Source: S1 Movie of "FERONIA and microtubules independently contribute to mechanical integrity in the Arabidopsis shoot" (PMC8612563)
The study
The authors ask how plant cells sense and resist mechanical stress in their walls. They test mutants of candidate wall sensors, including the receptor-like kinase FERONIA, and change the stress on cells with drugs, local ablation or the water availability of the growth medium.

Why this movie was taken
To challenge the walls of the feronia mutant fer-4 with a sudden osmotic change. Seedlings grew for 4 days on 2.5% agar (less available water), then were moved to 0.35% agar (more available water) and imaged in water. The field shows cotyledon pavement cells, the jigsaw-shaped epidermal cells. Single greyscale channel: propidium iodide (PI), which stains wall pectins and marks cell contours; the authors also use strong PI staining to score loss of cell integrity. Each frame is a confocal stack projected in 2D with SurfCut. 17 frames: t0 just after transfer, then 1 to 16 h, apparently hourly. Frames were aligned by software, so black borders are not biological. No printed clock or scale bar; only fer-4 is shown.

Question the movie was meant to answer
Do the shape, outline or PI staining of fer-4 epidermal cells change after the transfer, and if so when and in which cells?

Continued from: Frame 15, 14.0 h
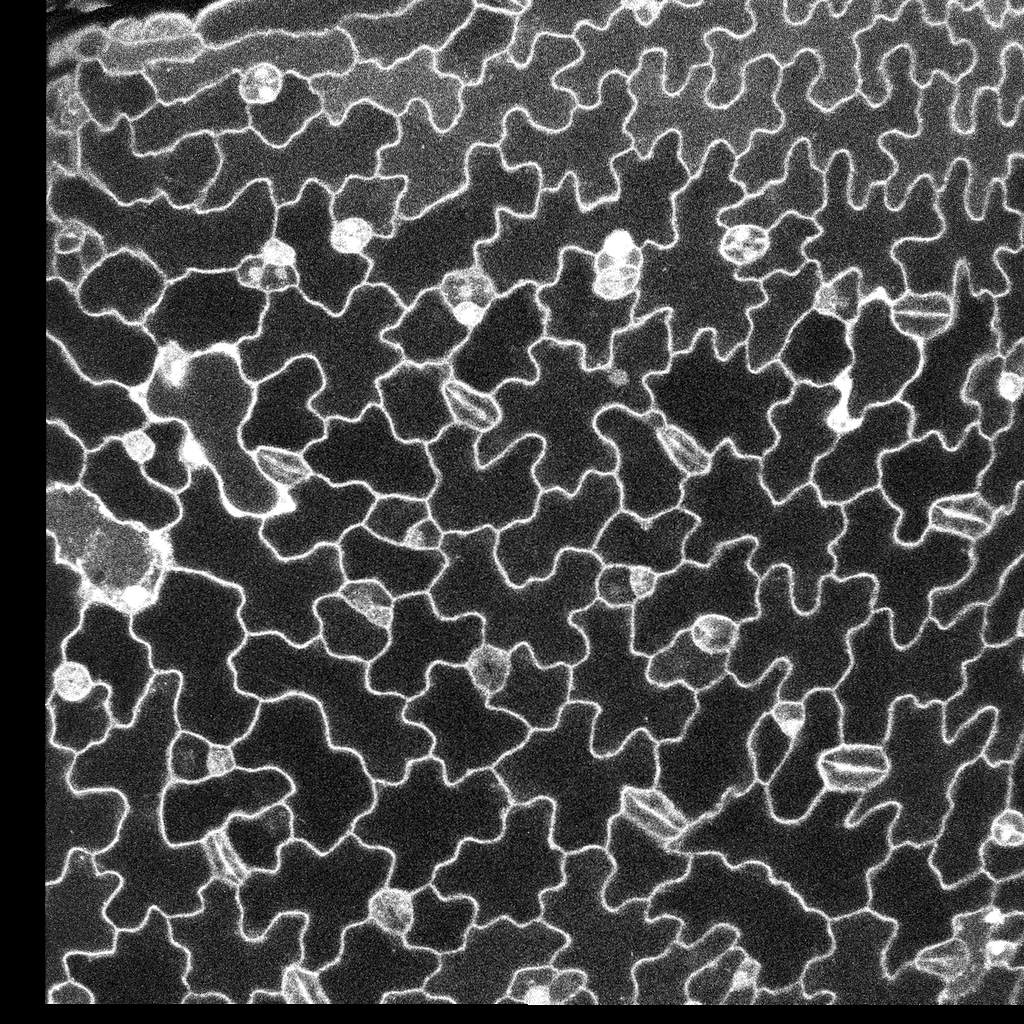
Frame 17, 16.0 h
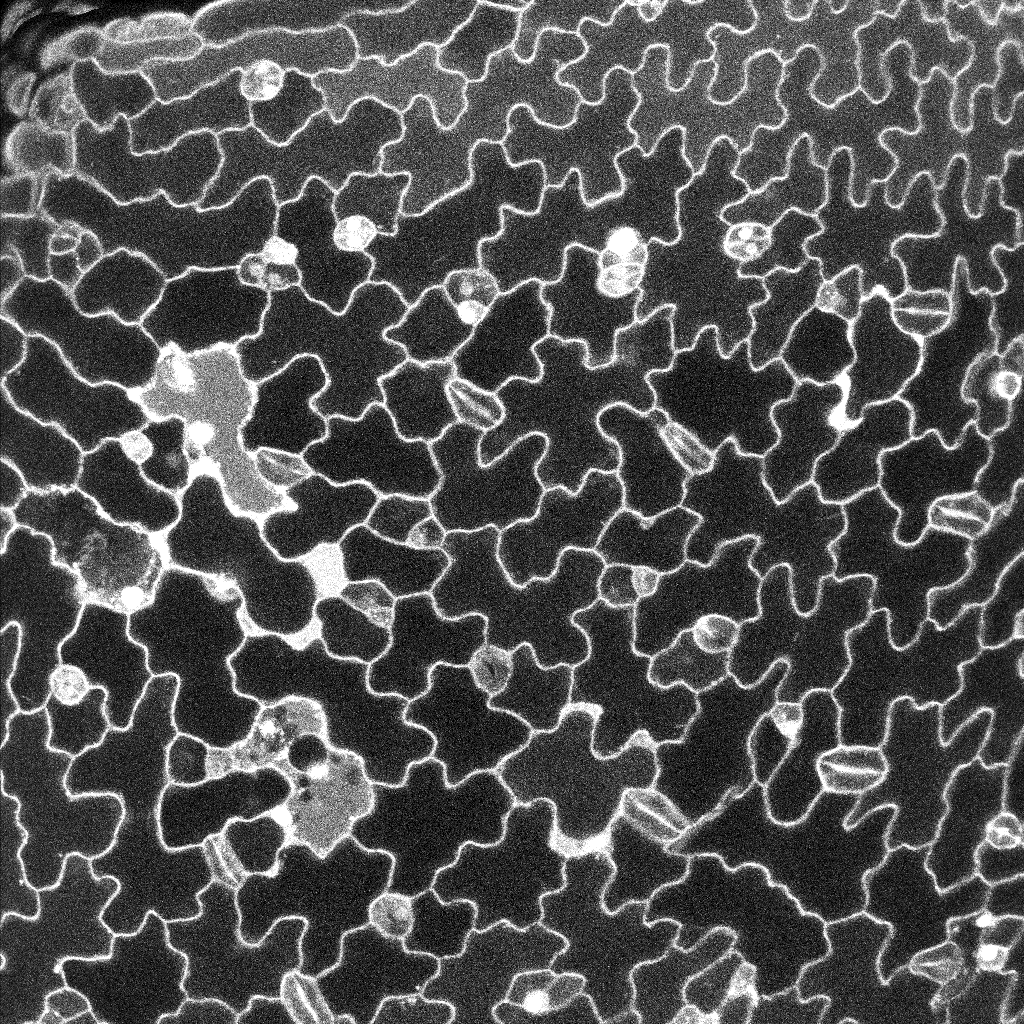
Pavement-cell failure resumes after a two-hour pause: three more cells take up PI in two hours, as many as between 10 and 12 h. By 15 h, a cell near the middle has PI packed into its lobes around a rounded vacuole, so its plasma membrane has probably failed before its tonoplast; the vacuole is greyer by 16 h. Another fills diffusely within the same hour, suggesting near-simultaneous loss of both membranes; by 16 h its contents are mottled around a dark, rounded compartment, perhaps a vacuole remnant.

The third fails by 16 h and borders two earlier casualties, which qualifies my 14 h remark about contact. Local spread or shared wall stress is possible there, but the 15 h failures do not touch earlier dead cells, and most neighbours stay dark.

The first large cell now loses its smooth compartment. Its interior, steady for about three hours, more than doubles in PI signal by 16 h and becomes more uniform: delayed tonoplast failure. The cell that ruptured at 13 h keeps dimming. Stomata separate by 1% or less. Delayed failure fits weak fer-4 walls under sustained turgor, but imaging stress remains possible, and wild type is not shown.

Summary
In the cotyledon epidermis, vacuolar turgor loads the pavement cells' shared walls, and growth depends on these walls yielding without the cells failing. Moving fer-4 to water-rich agar should raise turgor, though it was not measured. The sheet kept expanding for 16 h, by about 14% along one axis and 7% along the other. In projection its area grew 1.3–1.9% per hour over the first five hours, slowing to about 0.5% per hour at the end. PI-bright bodies appeared in small stomatal-lineage cells by 1–2 h without visible collapse, so dye loading there need not mean death. Pavement cells mostly excluded PI until about 10 h; haze beside their walls, including a patch near the margin that came and went several times, was probably projection. Two cells filled by 11 h and a third by 12 h. No more filled by 14 h, then two by 15 h and one by 16 h, making six. PI usually entered peripheral cytoplasm around a rounded vacuole, suggesting that the plasma membrane failed before the tonoplast. In some cells the vacuole boundary then broke down. Most neighbours survived.

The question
Partly answered. PI staining clearly changes: lineage cells brighten by 1–2 h, and six scattered pavement cells lose integrity from 11 h, in two bouts of three (11–12 h and 15–16 h), with internal breakdown at 13–14 h and 16 h. The tissue enlarges, but surviving pavement cells keep their lobes and neighbours. Their wall signal declines gradually, by roughly 15%, which bleaching, dye loss or wall thinning could each explain. The movie does not show why cells fail. The delay fits fer-4 walls gradually giving way under sustained turgor, but no wall break is visible. With no wild type or untransferred fer-4, long imaging, PI exposure and submersion remain alternatives.

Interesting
1. Vacuoles often outlast the plasma membrane. In the first large cell the vacuole turned slightly grey as the cell failed at 11–12 h, stayed at that level for about three hours, then filled by 16 h, which fits abrupt rupture better than a steady leak. The cell near the middle did grow greyer step by step from 15 h. I am fairly confident of the sequence, less so of the leak; a tonoplast marker plus vacuolar and cytosolic dyes would test it.

2. Failure is patchy. Four of six casualties lie in one half of the field, a fifth lies near the middle, and several adjoin stomata or lineage cells. The same half enlarged most in projection. Local wall stress or faster stretching could select cells, or dead neighbours could shift load. Confidence is low with six cells. Compare pre-transfer cell geometry, local growth and predicted stress with time of death across many seedlings, and ablate single cells to test for spread.

3. Expansion is uneven across the field more than it is directional. Over the first 8 h it was similar along both axes (about 6% and 5%). Afterwards one side widened by 5–9% while the other narrowed by 2–5% in projection, although the sheet lengthened nearly everywhere. A curved cotyledon turning or bending would do this; a growth gradient could contribute. Confidence is high for the unevenness, low for its cause. Measure growth on the curved surface in three dimensions, and plasmolyse at the end to separate elastic stretch from growth.

